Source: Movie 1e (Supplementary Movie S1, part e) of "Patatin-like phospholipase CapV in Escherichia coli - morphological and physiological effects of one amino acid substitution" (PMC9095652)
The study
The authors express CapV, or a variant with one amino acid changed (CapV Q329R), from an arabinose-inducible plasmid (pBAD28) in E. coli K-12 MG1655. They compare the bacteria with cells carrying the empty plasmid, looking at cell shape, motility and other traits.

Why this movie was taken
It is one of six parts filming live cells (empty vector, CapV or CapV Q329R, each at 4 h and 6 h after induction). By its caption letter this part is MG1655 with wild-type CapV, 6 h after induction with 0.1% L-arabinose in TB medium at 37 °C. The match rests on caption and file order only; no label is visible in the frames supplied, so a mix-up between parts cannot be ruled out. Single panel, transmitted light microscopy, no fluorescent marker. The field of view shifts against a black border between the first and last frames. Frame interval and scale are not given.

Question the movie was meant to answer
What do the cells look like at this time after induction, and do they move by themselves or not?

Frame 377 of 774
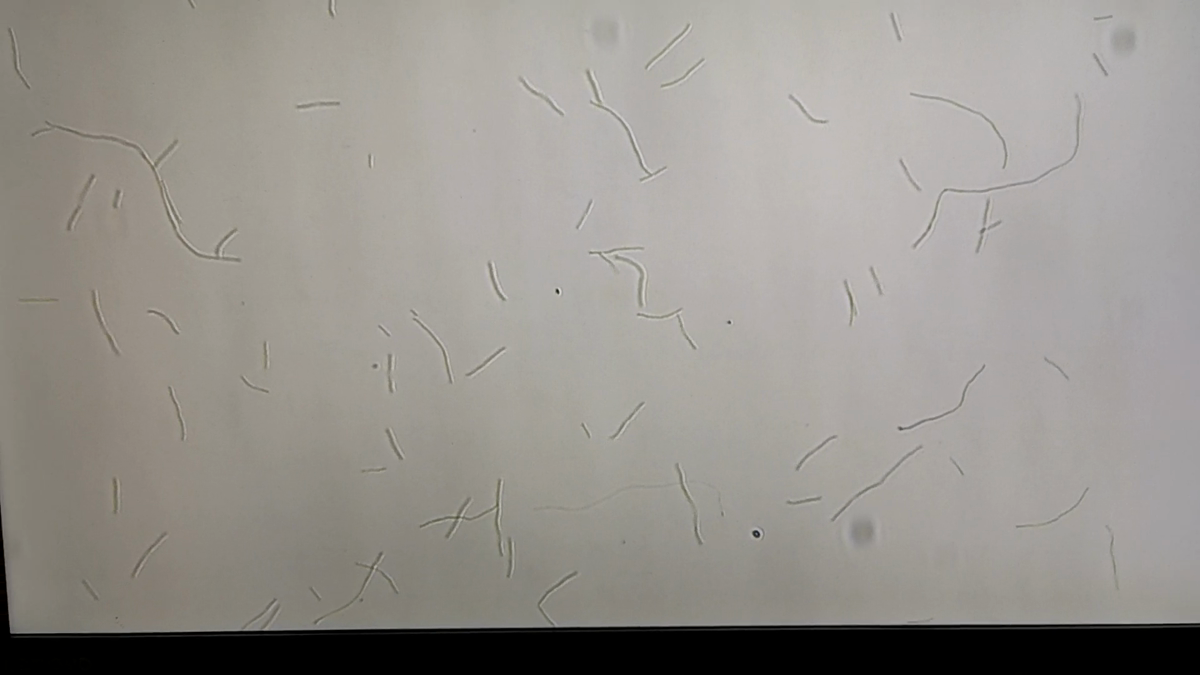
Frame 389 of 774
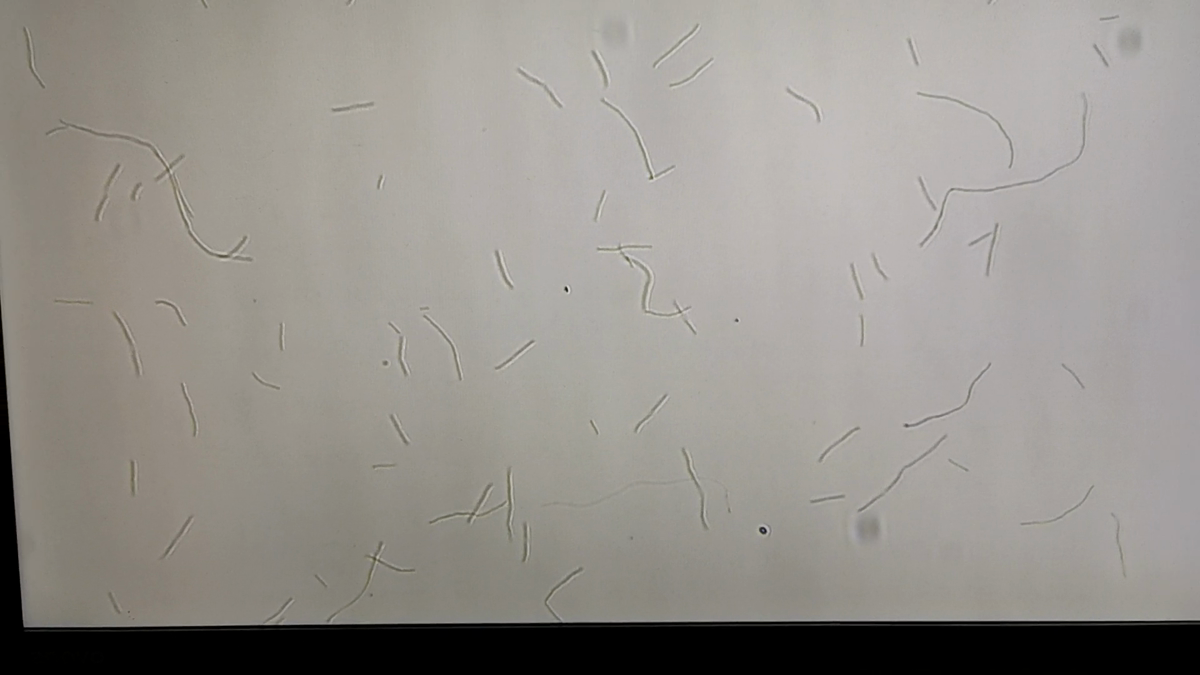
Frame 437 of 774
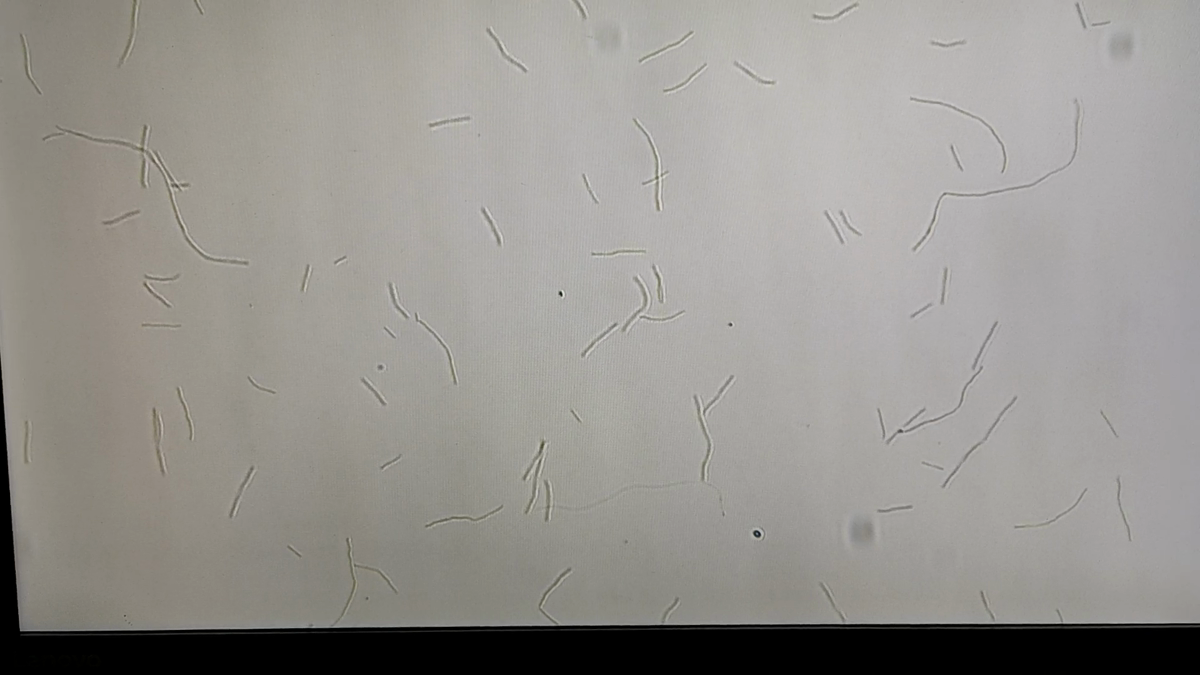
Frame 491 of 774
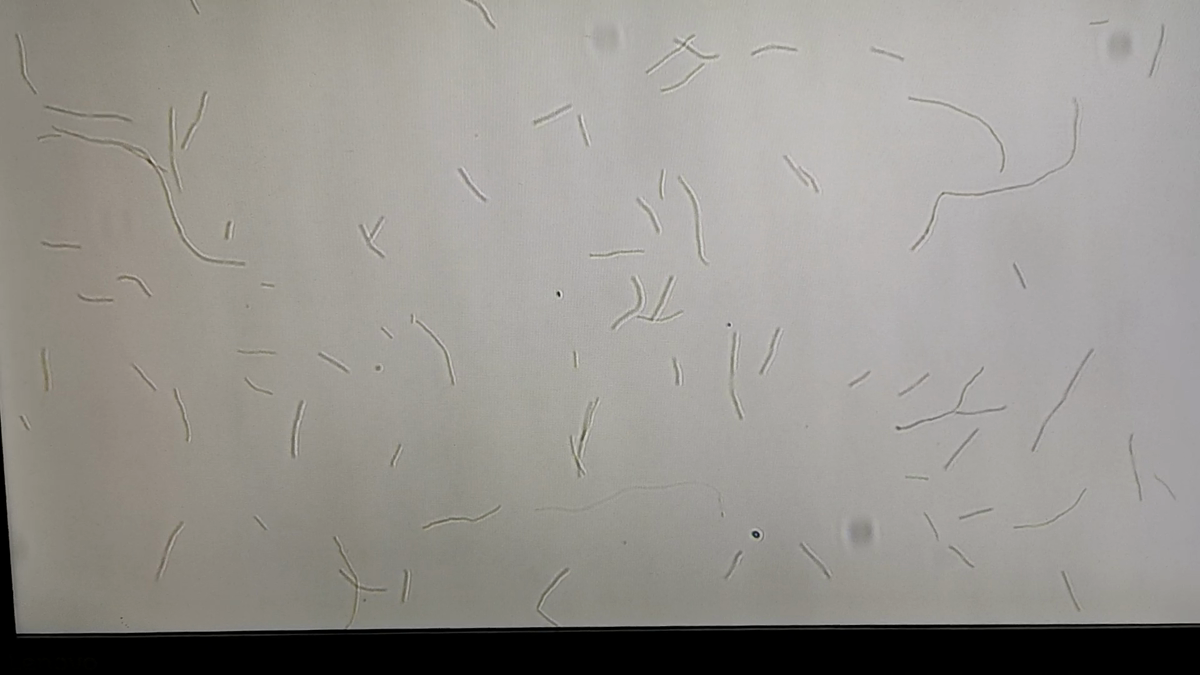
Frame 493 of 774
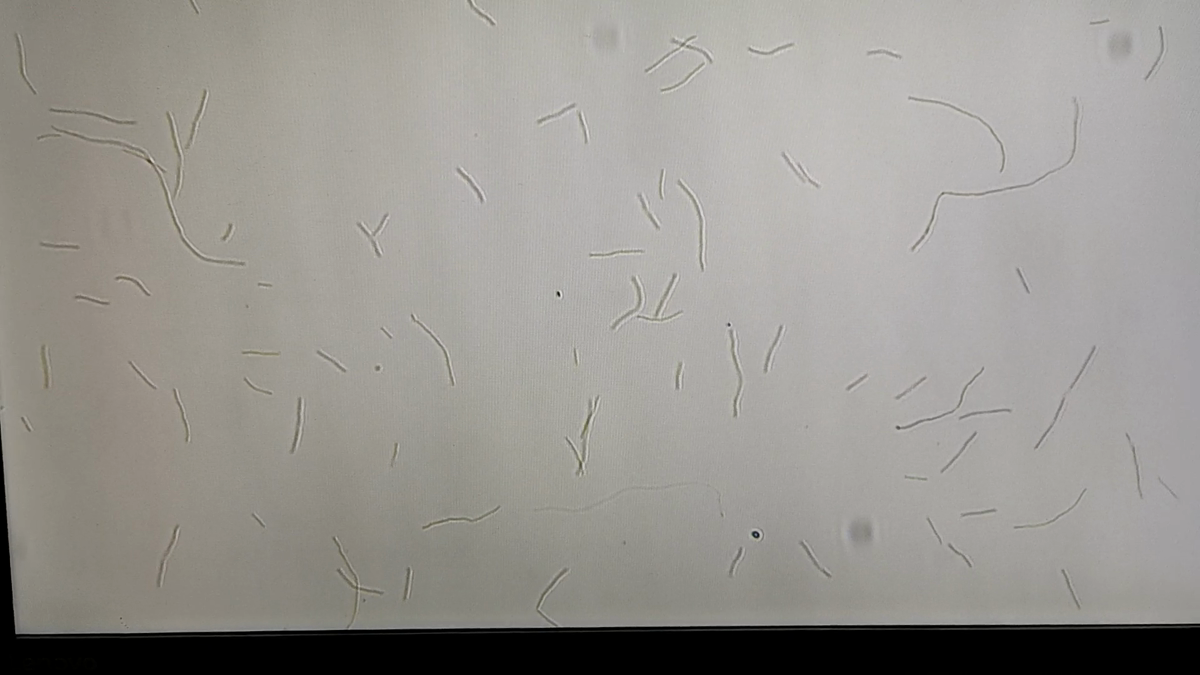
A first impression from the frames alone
A swimming rod stops and stays put: a possible surface attachment caught live. Seen: the rod advances along its own axis from about frame 309. It passes the oncoming filament around 420-442, curves gently, and keeps going to about 552. From 552-574 to 773 its place relative to the attached wavy filament is constant to within a small fraction of its length, while other free cells keep moving. Its outline still varies a little (for example, it looks steeper at 728, then returns). The notes describe cells as either stuck or moving; this cell appears to switch. Established: swimming E. coli can attach to glass. Inference: the arrest is adhesion by the body, a pole or a flagellum. The alternative is that its thrust exactly balances the late opposing drift, which seems less likely over about 200 frames.

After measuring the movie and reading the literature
A swimming rod abruptly stops and stays put
One elongated E. coli swims steadily, halts within a fraction of its own length, swings its rear end round, and then keeps its place until the movie ends while still turning a little, most likely because it has caught on a surface.

What cannot be tested comes first. Depth, flagella and adhesins are invisible, there is no scale or frame interval, and no resting, unattached control cell. So attachment is inferred, and this is one cell: 1 of 54 tracks with a moving phase.

The observation itself is right. With camera motion removed, the rod moves along its own axis from frame 309, slides past an oncoming filament at 421-445 and carries on. Its length before and after the crossing agrees, and the filament stays clearly longer. From 447 the track is unbroken. It travels at 0.8-1.0 px/frame until about 549 and at 0.03 px/frame in 551-561. The leading end stops first; the trailing end then swings by 12 px while the body bends. Apart from a small settling shift in 561-591 and a turn at 705-727, it keeps its place to frame 773, its centre within about 6 x 11 px.

One measurement counts against a simple reading. In 600-705 the rod's position is as steady as that of three attached cells, but its angle varies by 1.6 degrees against 0.3-0.6, and later by 5-7 degrees. Firm attachment of the whole body is therefore unlikely. Capture by the front part on a hold that allows turning fits best, at about 80%. A cell that simply stopped swimming near a surface remains possible at about 12%. Balance between swimming and drift is unlikely: of six moving track segments within 150 px, one runs opposite to the rod's heading, but two run along it.

Other movies give weak support. In the listed 1d movie, three of three examined short cells turn up and settle. Candidates in listed 1f were not checked by eye, and listed 1c could not be aligned well.

The paper uses Movie S1 only to say that the longest cells do not move and some shorter filaments swim. Figs 1, 2 and S10 do not show a swimmer stopping. The nearest paper I opened, PMC3406100, describes Salmonella that swim near a surface, stop, and sometimes stay to the end of filming. What is left is an elongated E. coli doing so in a readable order: an ordinary process, seen once.

The label matters too. Wild-type CapV at 6 h is mostly 2-6 um in Fig. 2, and files listed as 1a and 1b are fluorescence series. This movie more likely shows CapV Q329R.

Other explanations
1. Swimming ceased and the cell rests near the surface without attachment: about 12%. For: angular scatter above that of attached cells (1.6 versus 0.27-0.62 deg). Against: leading end stops before the trailing end; place kept through the ~20 deg turn. Free movers have a median angle SD of 5.2 deg over ~100 frames (n = 40), but they swim, so they are not a resting control. Without scale or frame rate the expected diffusion cannot be calculated.
2. Stopped by something invisible, or by another cell: about 5%. No visible object touches the leading end at 537-551.
3. Thrust balanced by opposing drift: about 2%. Of 6 moving track segments within 150 px after frame 553, one (+0.85,+0.60) does run opposite to the rod's former heading, but two run along that heading (-0.49,-0.50; -0.49,-0.54) and three elsewhere. Some segments may be the same cell.
4. Different cell: about 1%. 5. Stabilisation artefact: <1%; attached cells stay fixed in the same stack.

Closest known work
Nearest opened: PMC3406100 (passages). Salmonella Typhimurium near-surface swimming is divided into landing, swimming, stopping and take-off; stops last 0.3 s to the end of the movie, and stopping on cells did not need type 1 fimbriae or TTSS-1. Same: a swimmer stops on one spot until filming ends. Differs: normal Salmonella, stops mainly studied on host cells.
PMC8755817 (opened, passages): E. coli landing and adhesion; cites transient adhesion stops of E. coli O157:H7 near glass and 'head' or 'tail' collisions. Same: E. coli, swimmer to attached. Differs: its own tracks are 10-15 um from the surface.
Not opened, abstract openings only: PMC12442700, PMC7326100.
Left as new: only the elongated body, the order front-stop then rear-swing, and the loose hold, in one cell. Abstract searches returned no match, which is limited evidence.

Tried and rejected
My earlier statement that the stopped rod is as still as attached cells was wrong for its angle: measured with the same method in the same windows it turns 3-6 times more. A first version of that comparison picked up crossing cells (angle ranges above 100 deg for stuck cells) and was replaced by one that requires matching length, area and place. Pinning exactly at the leading pole was not upheld: the least-moving point lies 0.3 back, and in 600-705 it lies about 0.7 back but the differences are below 0.4 px. Of six late-arrival candidates in this movie's static map, one is this rod; three others were placed in view and are flexing or pivoting attached cells, (635,288), (354,560), (673,61); two were small and not checked. Backward automatic linking failed at the crossing; identity there rests on lengths and frame views. Absolute speed cannot be given.

